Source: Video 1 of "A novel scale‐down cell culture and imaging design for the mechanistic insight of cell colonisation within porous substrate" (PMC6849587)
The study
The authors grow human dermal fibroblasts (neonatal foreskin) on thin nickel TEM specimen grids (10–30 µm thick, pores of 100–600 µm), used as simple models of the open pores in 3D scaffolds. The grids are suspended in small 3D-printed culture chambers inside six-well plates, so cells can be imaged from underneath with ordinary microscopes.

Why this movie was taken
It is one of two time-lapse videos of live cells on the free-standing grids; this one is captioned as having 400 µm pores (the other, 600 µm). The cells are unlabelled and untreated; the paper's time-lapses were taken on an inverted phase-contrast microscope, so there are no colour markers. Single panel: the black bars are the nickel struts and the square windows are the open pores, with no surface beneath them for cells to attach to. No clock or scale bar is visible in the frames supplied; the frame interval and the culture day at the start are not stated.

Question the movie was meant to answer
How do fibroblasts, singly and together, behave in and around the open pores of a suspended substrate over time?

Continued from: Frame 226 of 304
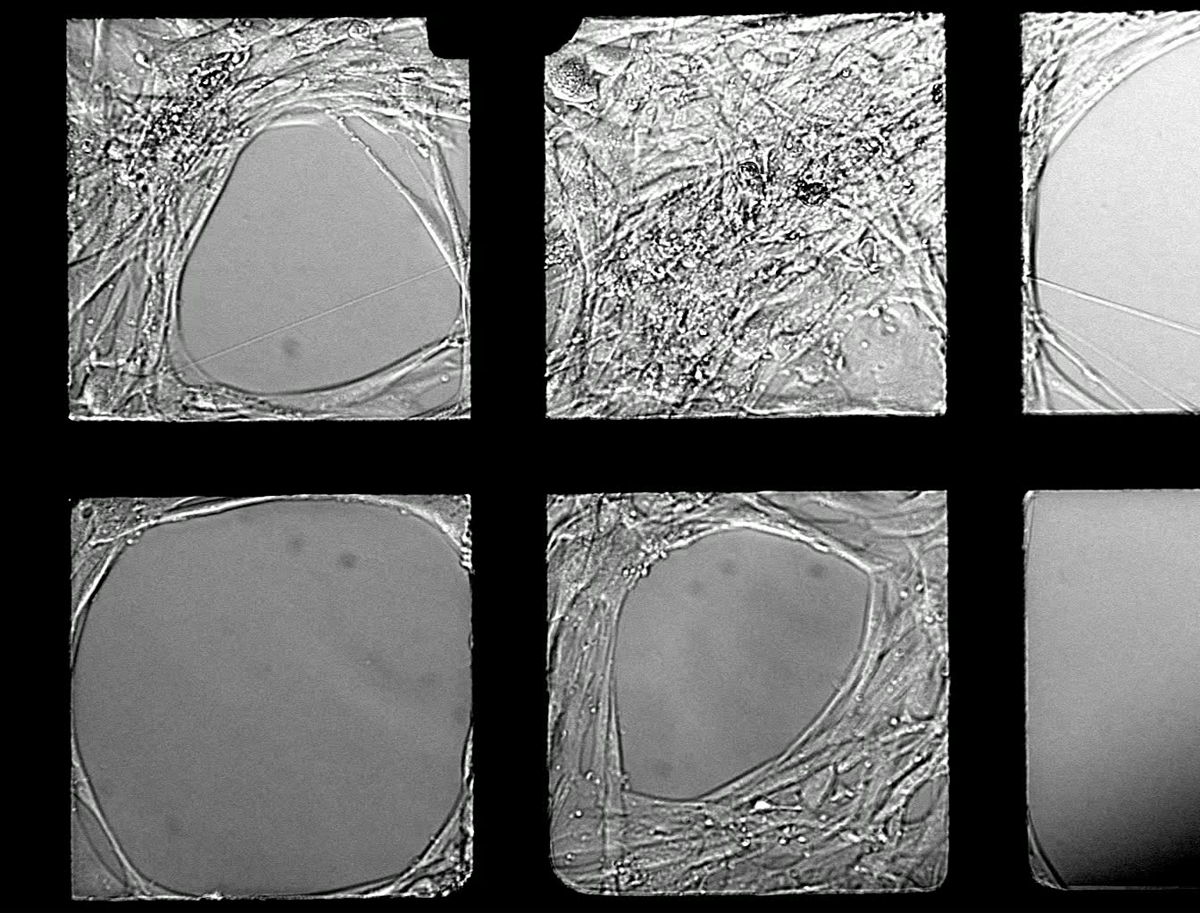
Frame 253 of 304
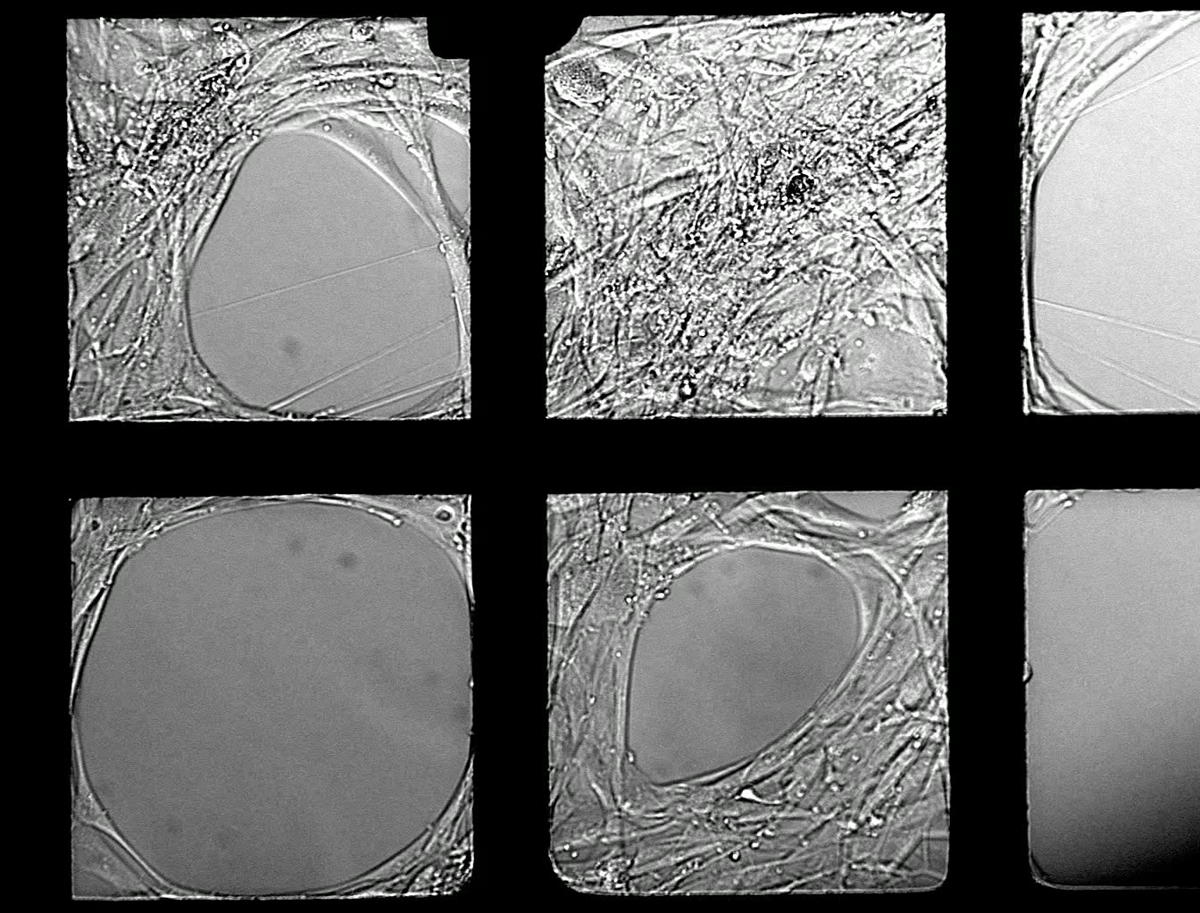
The fibroblasts keep closing one pore from well-supported edges while a thinner sheet elsewhere fails again. In the lower middle pore, the left, top and lower edges creep inward and the pointed upper right corner rounds off, probably because tension is now shared along a continuous rim. A bright cell rounds up on the top strut near that corner, then flattens as a window opens behind the rim. Division is plausible, but contraction alone could thin this tissue.

In the upper left pore, the lower right sheet draws down early into separate taut threads, reversing its recent gain. Cells fill the gaps between the upper right strands with a film, but a window then opens near the corner. The long thread appears to ride upward with its anchors. A cell swells in the lower left corner and flattens without opening the lining.

In the dense mass, a compact body near the bottom strut persists without visible daughters, so rounding or death are both possible. Spindle-shaped processes extend across the widening film beside it.

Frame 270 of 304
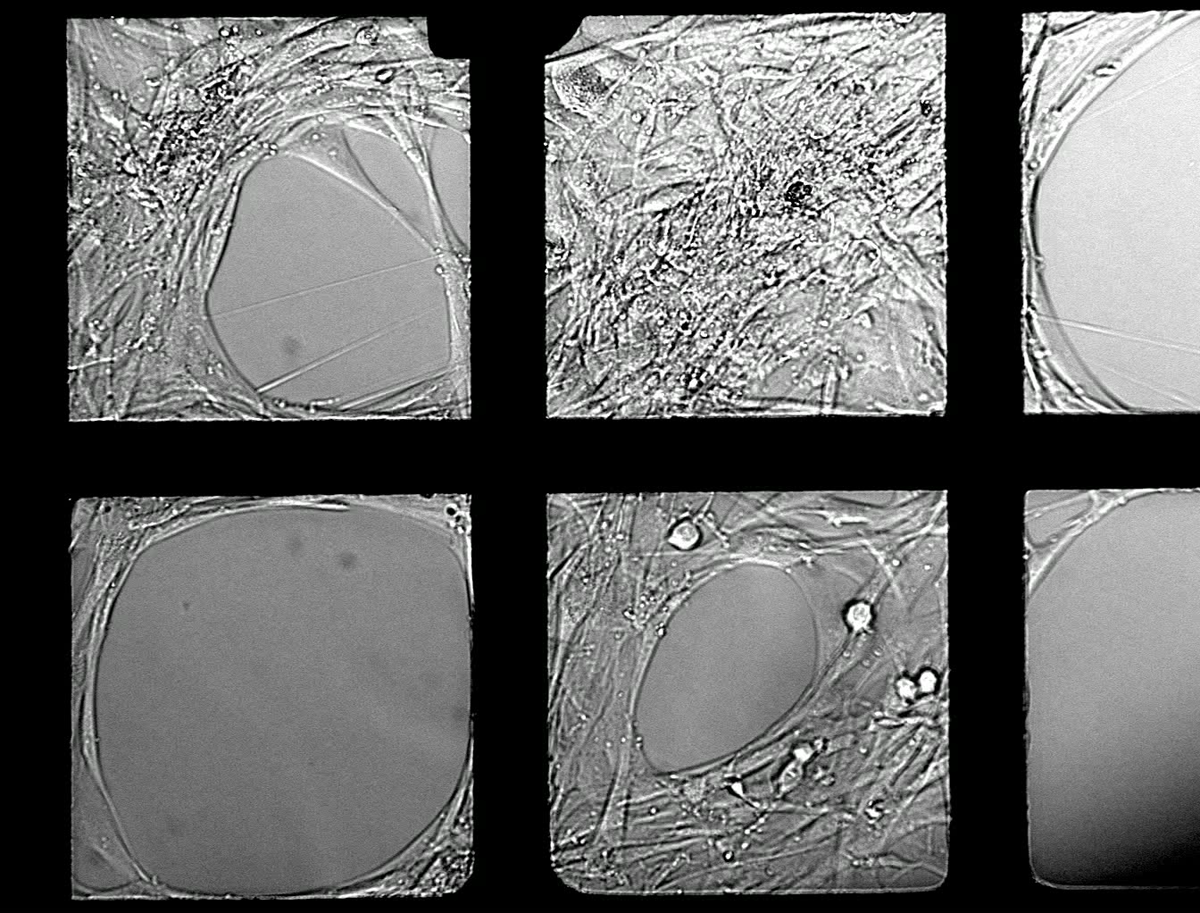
Several fibroblasts prepare to divide almost together inside the lower middle pore, and the tissue keeps closing around them. The right-wall cell draws in, becomes a smooth ball and ends as a close pair, strong evidence for division. The upper right cell shortens from a branched shape to a spindle and then a ball, while the top cell stays round, so both are probably in mitosis. A lower right cell becomes lobed; blebbing or division could explain it. Despite this, the right edge advances as a thin film, probably because spread neighbours and matrix carry the tension.

In the upper left pore, left and lower edges move inward, carrying the long thread's anchor, but the upper right film opens between its strands. Fibroblasts lift the left linings of the lower left and upper right pores into inward arcs. In the lower right pore, a bright cell on the left wall briefly bulges, then flattens or leaves before a larger arc spans the upper left corner; its contribution is uncertain.

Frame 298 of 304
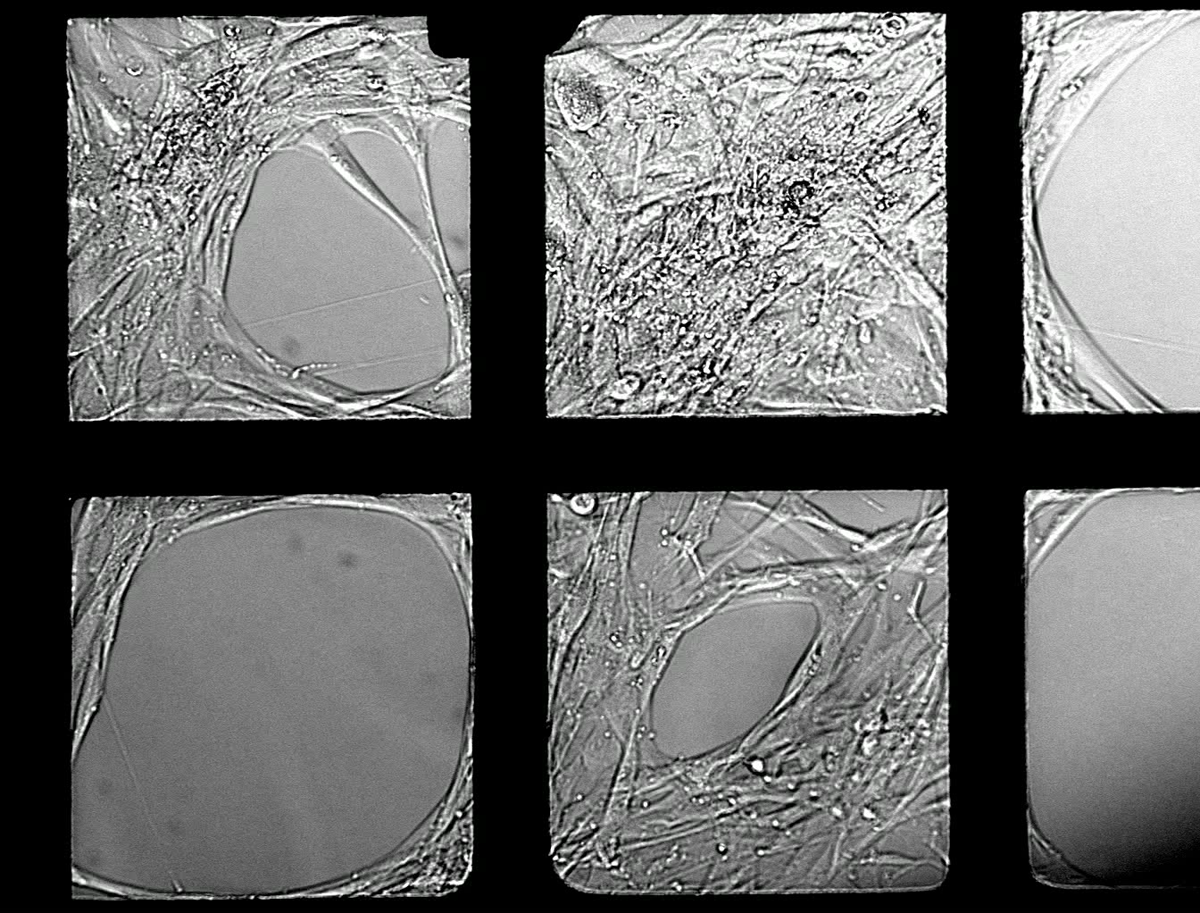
The fibroblasts complete their burst of divisions, and several offspring rejoin load-bearing tissue. In the lower middle pore, the right-wall pair flattens first. The upper right ball then becomes lobed and flattens into the rim, fitting division. Near the top strut, another cell rounds, splits into a clear pair, then elongates into a taut strand, though a window opens behind it. The earlier round top cell becomes spiky without visible daughters, so its mitosis remains unproven. The central opening shrinks, mainly as its upper edge moves down.

In the upper left pore, a cell on the free left edge rounds, appears paired and flattens without breaking the edge. The lower lining advances, while the torn upper right film condenses into strands.

The lower left pore's lining thickens above, but its lower span fails late, leaving a fine thread. A cell had rounded higher on that lining, but flattened before the failure, so contraction of a thinning bridge seems the likelier immediate cause.

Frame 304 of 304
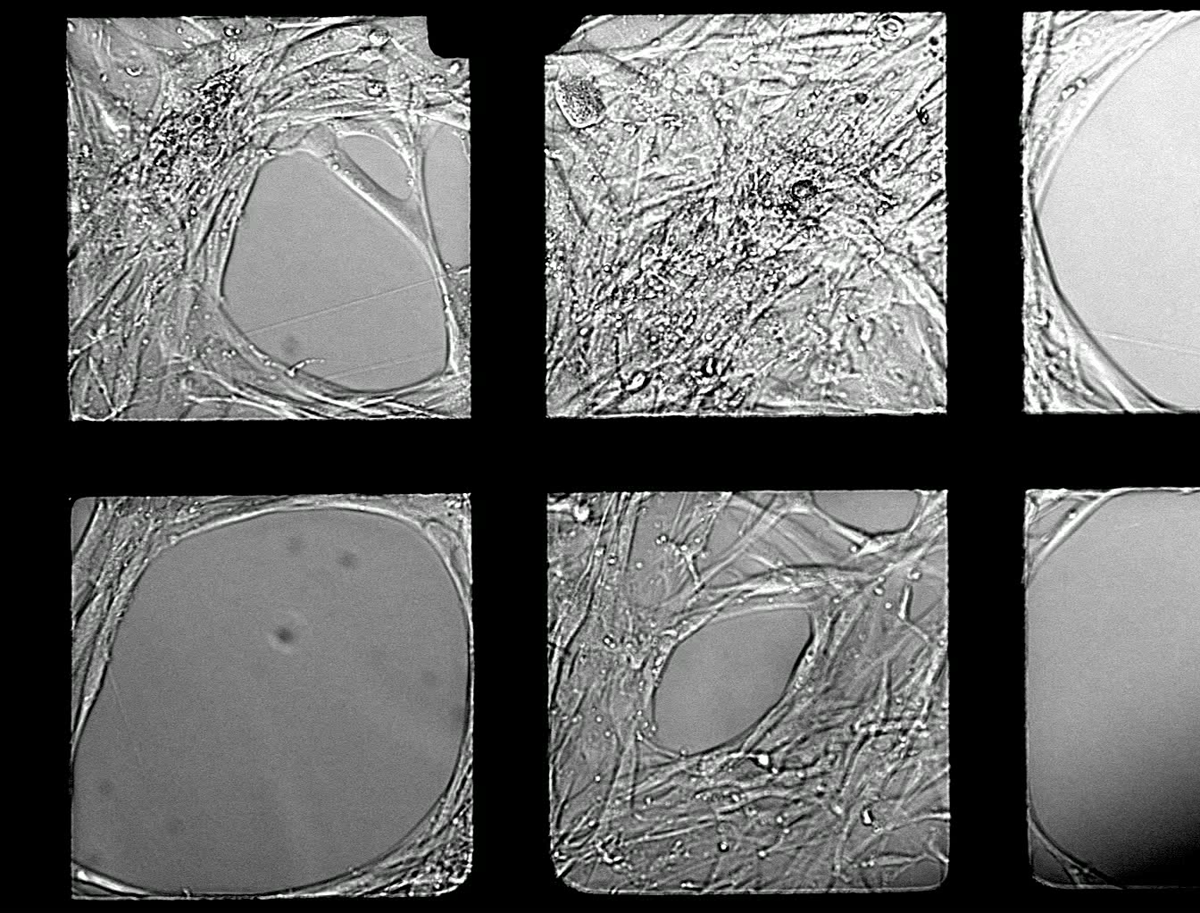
The fibroblasts end the movie filling one window with thin film while others widen, and two more cells leave their rounded state. In the upper left pore, film spreads up from the point where the two strands of the torn corner converge, turning the sharp wedge between them into a smaller, rounded window with roughly a third less open area. Cells probably spread along both strands at once, where the gap is narrowest, much as they bridge corners. The window beside the right wall does not close with it, and the one beside the top strut of the lower middle pore widens by about a quarter while keeping a smooth, rounded rim, so contraction still outpaces filling there. The central opening shrinks only slightly.

In the lower middle pore's upper left corner, a smooth ball becomes lobed within a few frames, then irregular. A rounded cell at the dense mass's lower left elongates and shrinks in outline over the same period. Division followed by respreading fits both, but daughters are not clear, and neither breaks its tissue.

The lower left pore stays largely open, its remaining thread now fainter. Closure therefore remains local and reversible, strongest where neighbours share the load.

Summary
Dermal fibroblasts can grip only the nickel struts, one another and probably their own matrix, so tissue over a pore is a balance between contraction and anchorage. Early on (frames 1–33), thin bridges collapsed while corner linings with several supports persisted. From frame 29, cells rounded off corners and built smooth, inward-curving edges, probably held by shared actomyosin tension. Edges then lifted into cords that left windows behind them (frames 70–90 and 163–201), and cells later filled some of these (201–226). Several cells rounded and became pairs, most likely dividing, and some then flattened back into the lining.

Gains were reversible: the upper left sheet dropped at frames 57–58, regrew, then tore between frames 150 and 163. By frame 304 the dense upper middle mass covers its pore, partly with thin film. The lower middle opening has shrunk from about 65% of its pore to 8%, though it re-widened between frames 60 and 118. The upper left has gone from about 63% to 23%, while the lower left is still about 70% open. The frame interval is unknown, so rates cannot be given.

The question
The movie answers this partly. Single fibroblasts span corners or hang as strands, but these often let go within one frame interval (4–5, 32–33, 108–109). The cell usually survives: two that recoiled spread again on a strut (5–21, 33–43), one went on to divide (109–120), and a rounded cell spread back into a corner arc (162–177). Together, fibroblasts form concave edges that advance from corners and supported linings, most clearly in the lower middle pore (138, 226, 304), and can cover a pore (upper middle, 1–150). Collective tissue also tears (57–58, 150–163), so group support improves stability without guaranteeing it. Unlabelled images cannot separate migration, division, contraction and matrix deposition. The pores began with different amounts of tissue, so their outcomes are not matched comparisons, and pore size was not varied here.

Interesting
1. Presumed mitotic rounding preceded the failure of two lower middle corner bridges (58–68, 92–106) and the loss of a lower left corner lining (104–120), while thicker tissue survived similar rounding. Division may unload a bridge's adhesions; in other cells, focal adhesions are dismantled at mitotic entry (PMC9106588). I am moderately confident of division but less so of cause, since other tissue failed without visible rounding (32–33, 57–58, 139–142), and one cell released its anchor before it rounded (108–111). Labelling chromatin and adhesions, then blocking mitotic entry, would test it.

2. Fine threads outlast the tissue around them, and their anchors shift. One in the upper left appears to last from 163 to 304, its ends sliding together by roughly a tenth of the pore width toward the bottom strut, then back, then down again; another withdrew slowly (upper right, 184–201). They could be retraction fibres, cell processes or matrix, perhaps guiding later cells. Their persistence is clear, their identity is not. Membrane and fibronectin labels with laser cutting would distinguish them.

3. Edges lift into cords, open windows and are sometimes backfilled (lower middle, 163–226); at the end one window fills while another widens (298–304). Closure may therefore alternate between contraction and refilling. The sequence is clear, but the mechanism is a guess. Nuclear tracking with timed myosin inhibition and washout could test whether lifting needs contraction and whether filling uses migrating or newly divided cells.

